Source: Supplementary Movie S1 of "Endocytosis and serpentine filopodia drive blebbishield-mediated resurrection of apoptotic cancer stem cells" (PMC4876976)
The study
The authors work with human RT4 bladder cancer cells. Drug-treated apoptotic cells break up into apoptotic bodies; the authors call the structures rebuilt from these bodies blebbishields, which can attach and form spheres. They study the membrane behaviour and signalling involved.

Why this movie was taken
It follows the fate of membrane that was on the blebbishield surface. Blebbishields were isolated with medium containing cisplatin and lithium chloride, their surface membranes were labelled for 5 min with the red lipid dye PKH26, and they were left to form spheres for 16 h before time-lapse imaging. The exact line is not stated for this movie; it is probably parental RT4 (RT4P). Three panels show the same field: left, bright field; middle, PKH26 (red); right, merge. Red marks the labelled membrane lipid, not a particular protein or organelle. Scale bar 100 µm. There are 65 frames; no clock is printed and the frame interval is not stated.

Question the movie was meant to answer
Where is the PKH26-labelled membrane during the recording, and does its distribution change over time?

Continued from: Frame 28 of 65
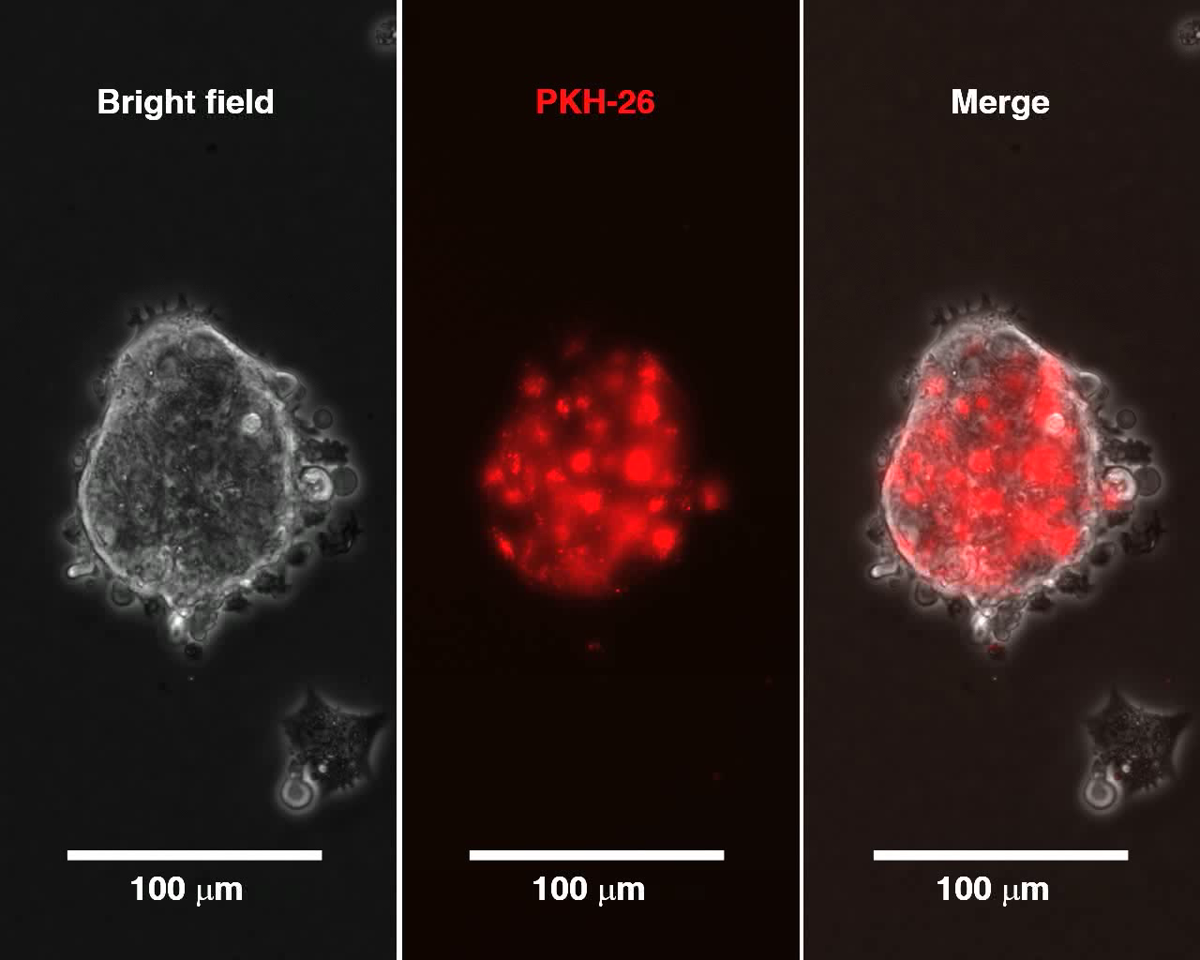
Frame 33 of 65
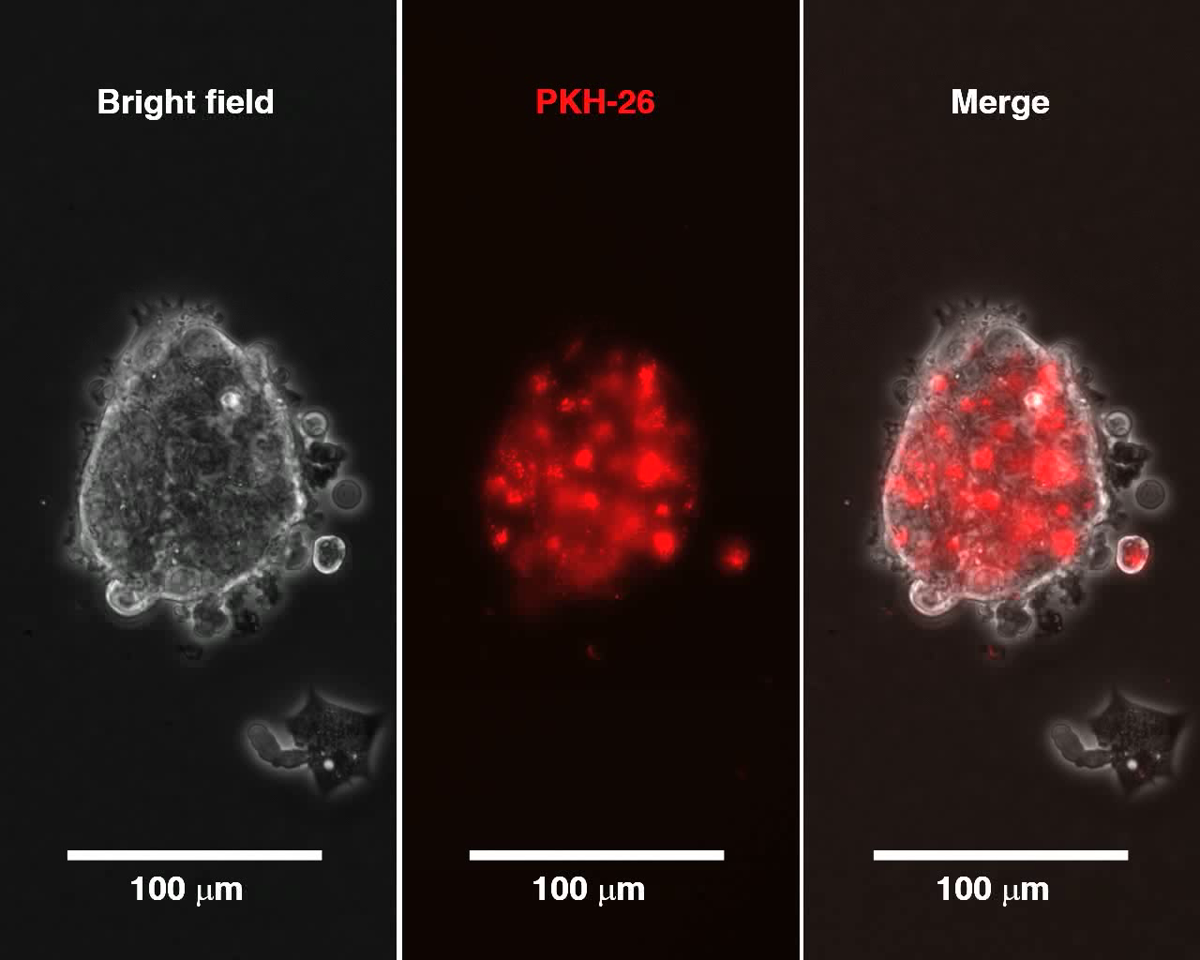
The sphere appears to release a labelled body from its flank. The blister with PKH26 at its base slides down the margin at frame 29 and bulges outward at frame 30. By frame 31 it stands clear as a bright-rimmed body about 15 µm across, and it stays there, so this is not another quick bleb cycle. A thin tether, or contact through the faint neighbouring lobe, cannot be excluded.

Its label sits mainly inside the rim, mostly to one side, as internalised vesicles would, though overlying membrane could look similar. Its size and coherent movement strengthen the case for a labelled blebbishield or cell squeezing out of the sphere, probably the same body that has been shifting along this flank, rather than vesicles pushed into an ordinary bleb. Contraction or weakened adhesion probably helps.

The main patches remaining in the sphere largely keep their arrangement, so the loss is local. A large blister rounds up at the opposite lower corner by frame 33, with little dye beyond a faint haze. The neighbouring cell keeps cycling its unlabelled bleb, nearly retracting at frame 32 and extending again at 33.

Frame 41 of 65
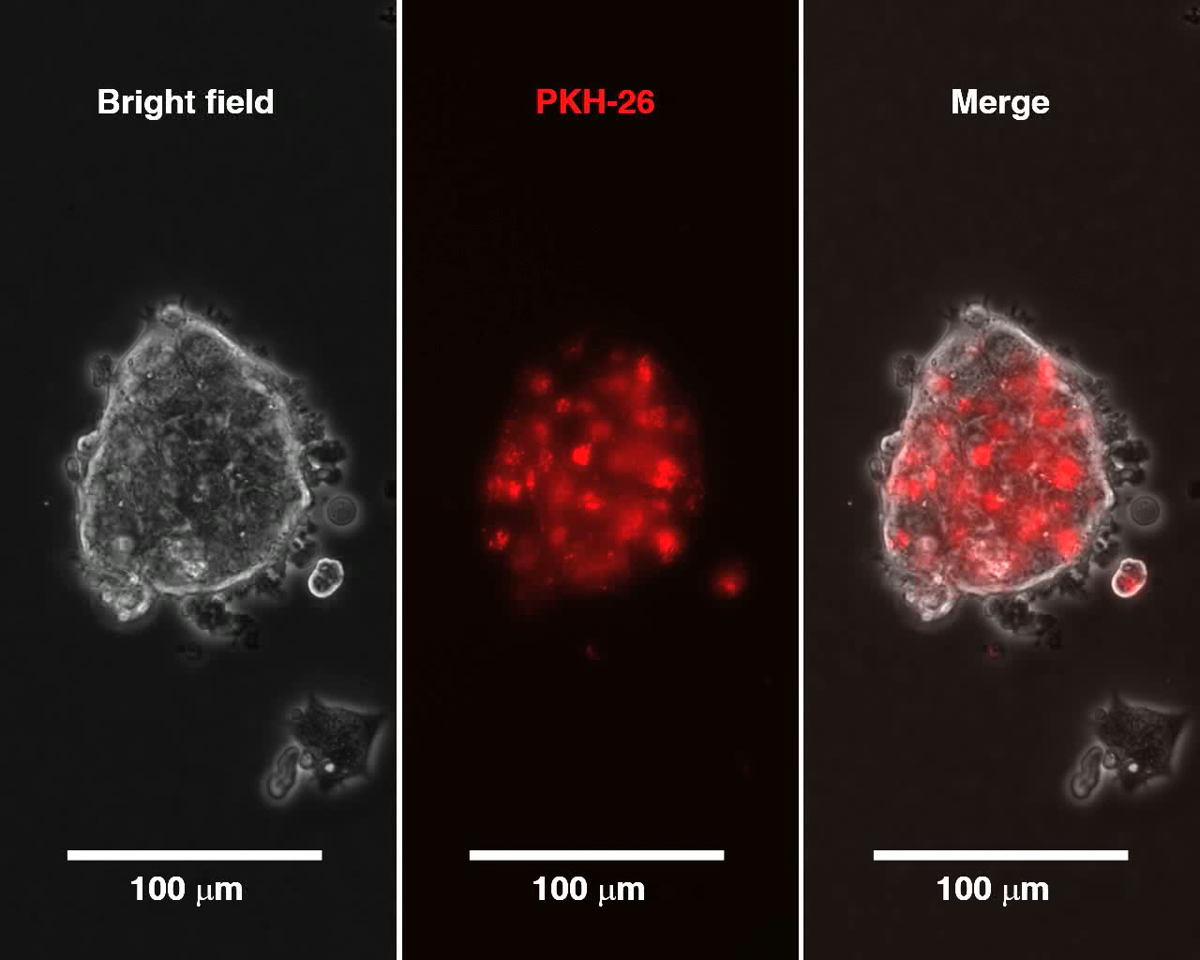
The sphere now keeps most of its labelled lipid where it was while its surface goes on blebbing, and the body it released looks truly separate. That body moves roughly 8 µm further along the flank, mostly by frame 36, then stays nearly still. The faint lobe beside it is no longer visible, which weakens the case for contact through that lobe, though a fine tether remains possible. Its PKH26 stays inside the rim, so it has probably carried a stable internal pool away with it.

Meanwhile, the lower-corner blister swells through frame 38, then shrinks into granular lobes with little dye. Blisters also rise on both upper shoulders, and the right-hand one is gone by frame 41, fitting repeated cortical detachment and contraction.

The small labelled body below the sphere stays fixed while lobes above it change, so it is probably an anchored fragment, not cargo on a live protrusion as I suggested.

The neighbouring cell withdraws its unlabelled bleb and extends it again by frame 41.

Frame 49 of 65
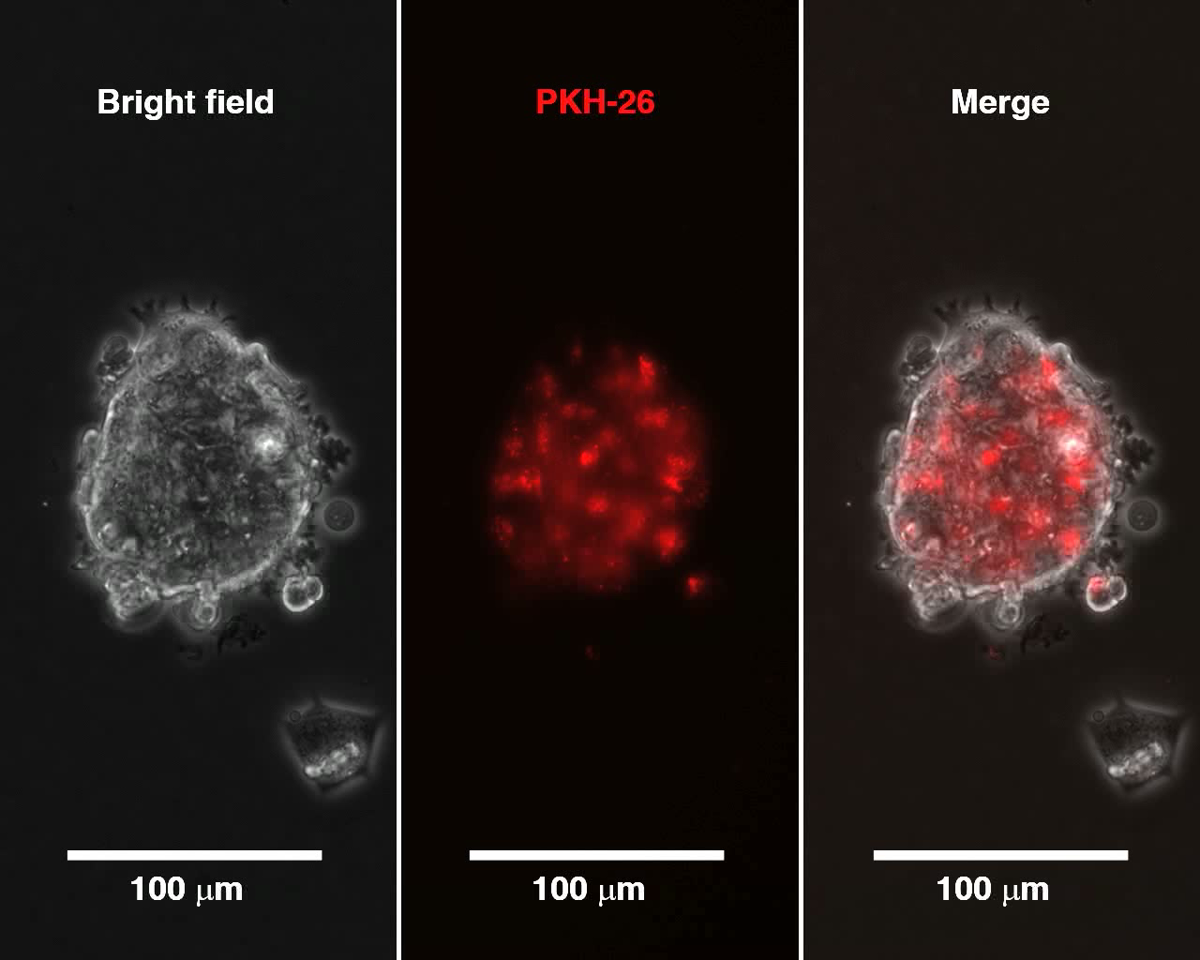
The released body moves back toward the sphere, so I was too firm in calling it truly separate. It shifts inward at frame 42, swings outward at 44 as its dye turns to another side, returns at 45 and steps inward again at 48, ending about 10 µm closer to the lower flank. An elastic tether, its own blebbing movements or drift could each do this, and no tether is resolved. The body also becomes clearly two-lobed: its PKH26 stays in the lobe nearest the sphere while the clear outer lobe carries little. Internal labelled vesicles excluded from a new bleb would give this polarity, which fits a live, blebbing blebbishield.

Within the sphere, a bright refractile body appears at frame 46 directly over the largest PKH26 patch, on the released body's side, and persists. It is probably a cell rounding up or a bleb seen face-on. The patch looks wider at first, but its edge is granular and by frame 48 it pinches into two parts, so it is probably a cluster of vesicles or small bodies. The other main patches hold, and the final dimming includes the background. A poorly labelled blister emerges on the lower edge at 42 and keeps changing shape.

The neighbouring cell's unlabelled bleb keeps cycling, now lying over the cell.

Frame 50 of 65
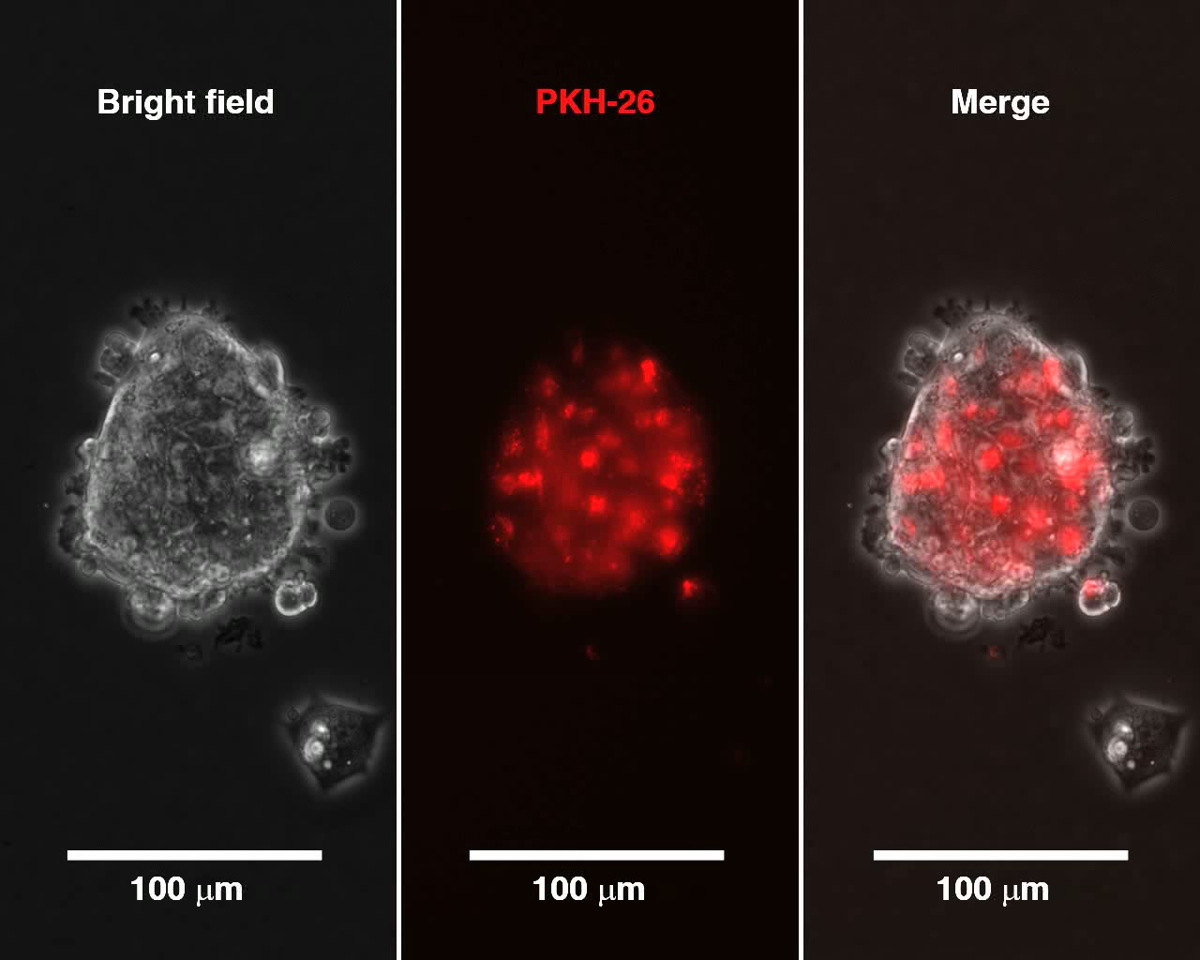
The sphere's surface turns over within one frame, while its labelled lipid stays where it was. The poorly labelled blister on the lower edge collapses into low lobes. Beside it, the granular lobes at the lower corner give way to a round, clear blister, and lobes swell along the upper part of the released body's flank. This fits local cycles of cortical detachment and actomyosin recovery, with pressure probably relieved at whichever site is weakest.

The main PKH26 patches keep their arrangement. Fine puncta near both flanks are now easier to resolve, but the signal is sharper and brighter overall, so focus explains this better than patches breaking into vesicles.

The released body edges about 3 µm closer to the sphere and keeps its two lobes, with dye still in the near one, so its polarity is stable for now. The neighbouring cell's refractile material gathers from a granular mass into a few compact, rounded bodies, still without clear PKH26.

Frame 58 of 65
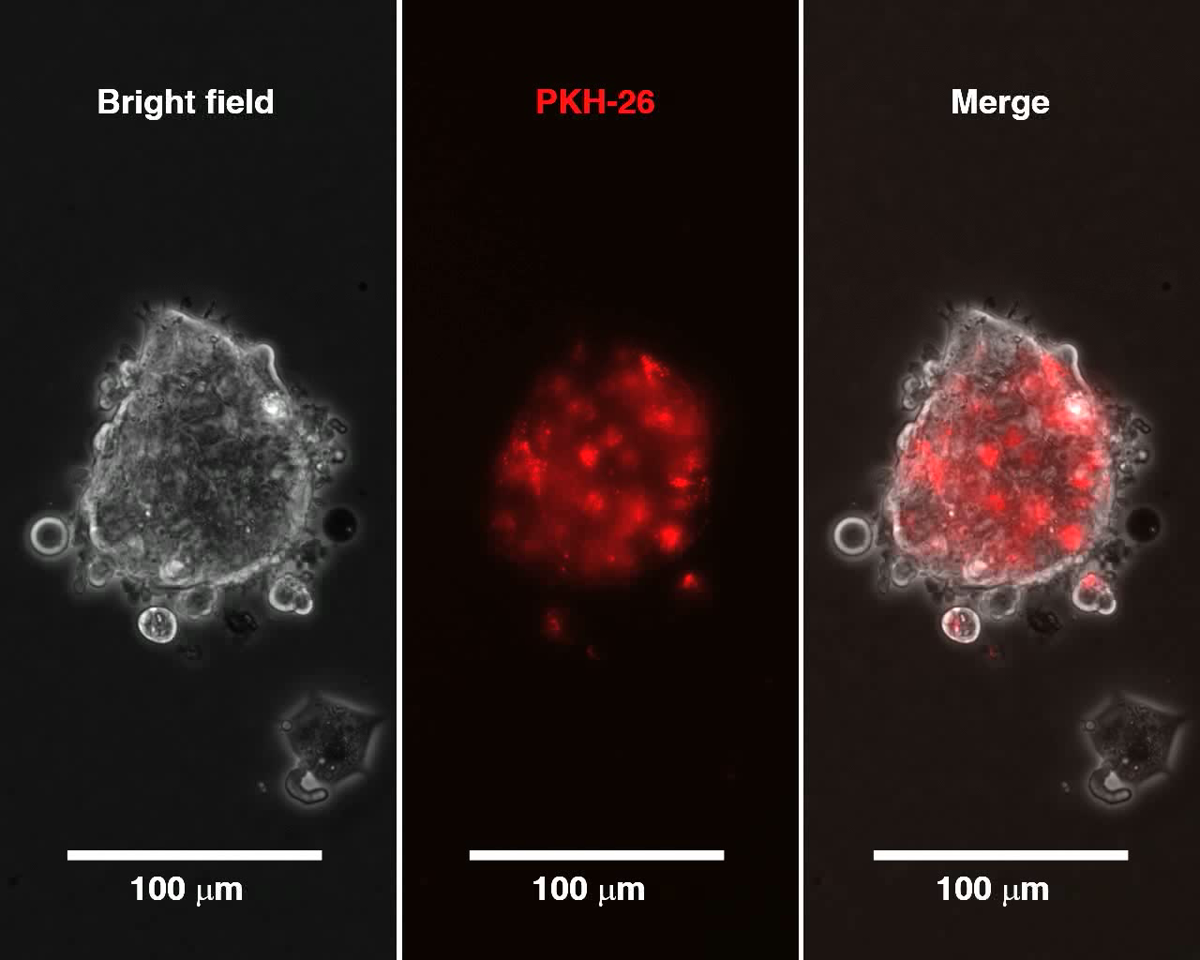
The sphere appears to shed a second PKH26-labelled body, so the earlier release was not a lone event. From frame 51 labelled haze bulges below the lower edge, and by 52 a clear blister stands beside a granular, labelled lobe. The pair stretches outward through frame 55, merges into a single rounded body at 56, and by 57 that body, about 15 µm across, stands clear with labelled granules inside its rim. The lobe's contents probably flowed into the blister as it rounded up, carrying internalised label with them. This supports a labelled blebbishield or cell squeezing out, though a fine tether could remain.

Inside, the largest patch breaks up: it splits at frame 51 and shrinks to small granular pieces, while the central and lower flank patches keep their size. The refractile body that lay over it moves about 20 µm toward the upper shoulder, much of it at frame 51, and a patch there brightens. Label may travel with this mobile body, or the body may only brighten what lies beneath it.

On the far flank, a finger-like protrusion at frame 51 rounds into a clear body of similar size, on a stalk at 53, with no obvious dye. The smooth round body beside the other flank abruptly darkens at 51, with a bright speck shifting inside, so its contents have probably changed. The first released body keeps its polarised label, and the neighbour's unlabelled bleb keeps cycling.

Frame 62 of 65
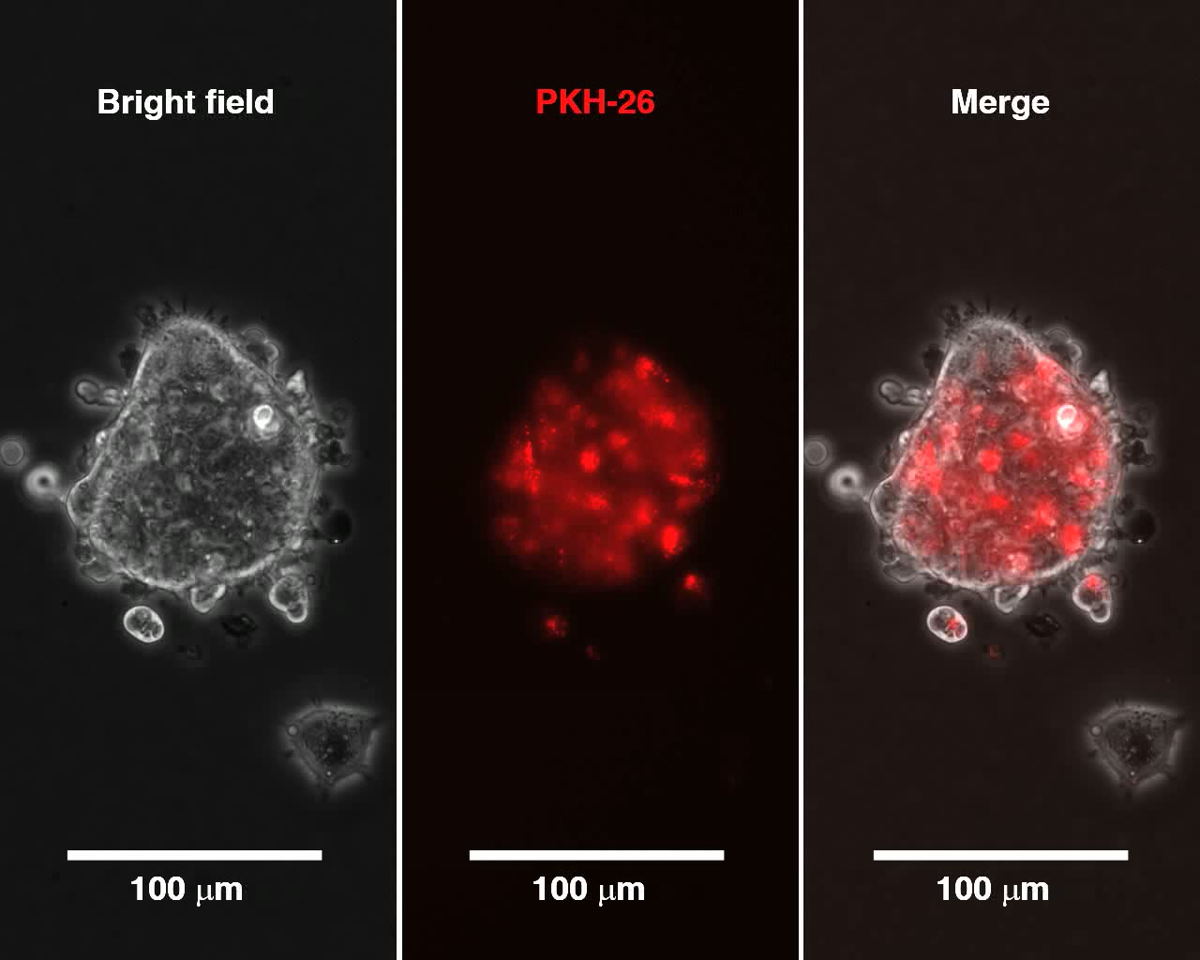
The sphere keeps its central and lower PKH26 patches, while the fragments of its former largest patch stay small, and it goes on losing bodies from its surface. The second labelled body stays clear of the lower edge, becomes oval and shifts about 5 µm along it. Its granules gather toward one side inside the rim, as they would if internal vesicles clustered, though a rolling body could look the same. The first released body still holds its dye in the near lobe while its clear lobe changes shape.

On the far flank, a clear round body at the margin at frame 59 moves roughly 30 µm outward by 62, going out of focus, so it has probably detached and is drifting. The larger clear body lower down has gone from its place by frame 60. A smaller ringed body then lies against the margin and, by 62, beyond a tapering bulge, perhaps a shrunken, tethered remnant. None shows obvious dye, so shedding need not remove much labelled lipid.

The neighbouring cell withdraws its bleb at 59 and puts out no large one through 62, its longest clear pause yet.

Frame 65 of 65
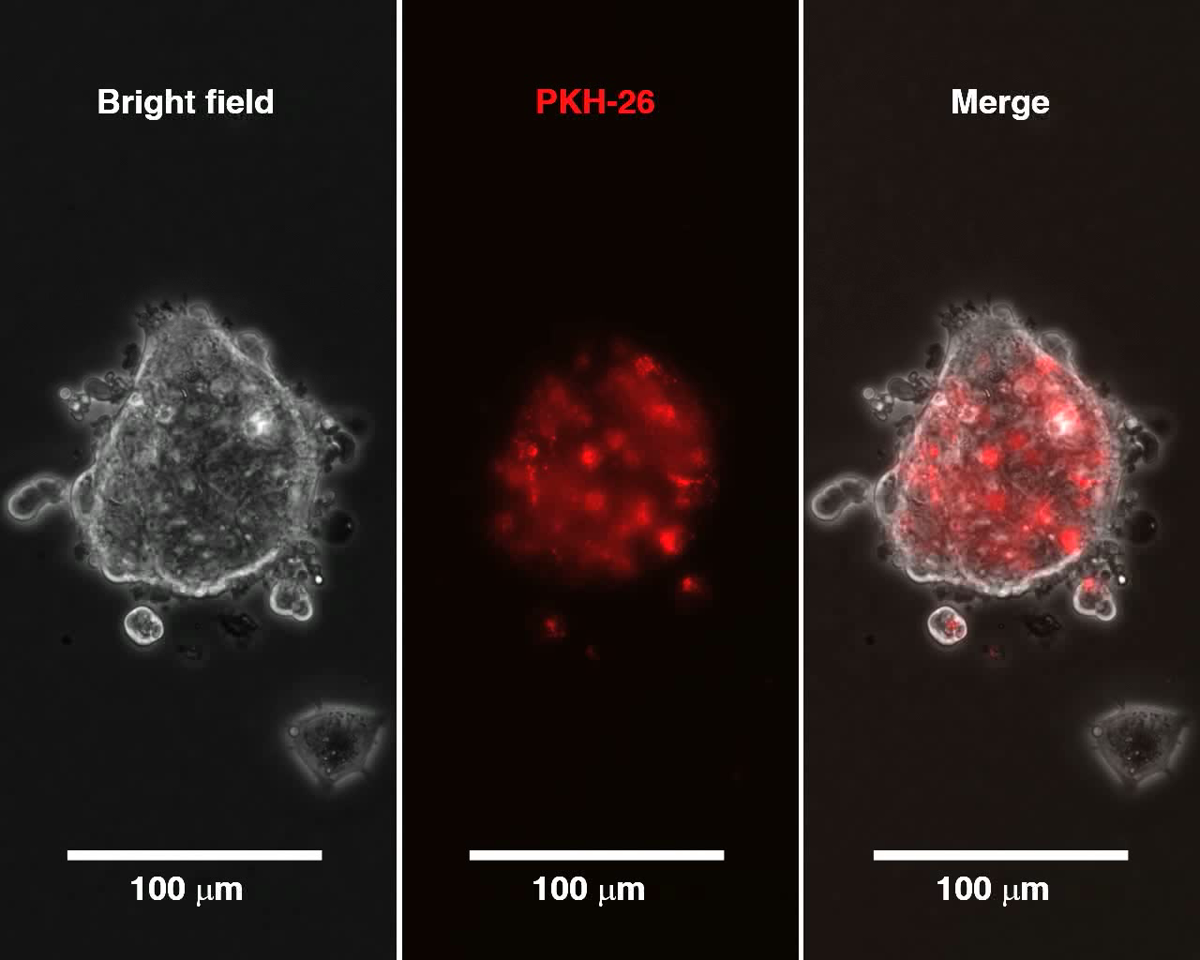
The sphere keeps blebbing to the end, and the ringed body on its far flank proves to be more than the shrunken remnant I suggested. It enlarges at frame 63, swings down close to the margin at 64, then stretches outward as a curved, sausage-shaped process by 65, still apparently joined by a narrow neck. That suggests a live protrusion, probably filled by flow through its stalk, and it shows no obvious PKH26. The drifting clear body, at the edge of view at 63, is out of sight by 64, consistent with detachment, while the lower-edge blister rounds up at 63 and collapses by 64.

The central and lower labelled patches persist. Near the far flank, the clustered puncta look sparser and rearranged by 65, though overall dimming contributes. Both labelled outer bodies keep their dye to one side. Across the movie, the labelled lipid lies mostly in discrete patches and puncta within the sphere's outline, probably largely internal. It shifts locally, disperses as the largest patch did, or leaves with shed bodies, rather than visibly recoating the surface. The neighbouring cell remains spread, without a large bleb.

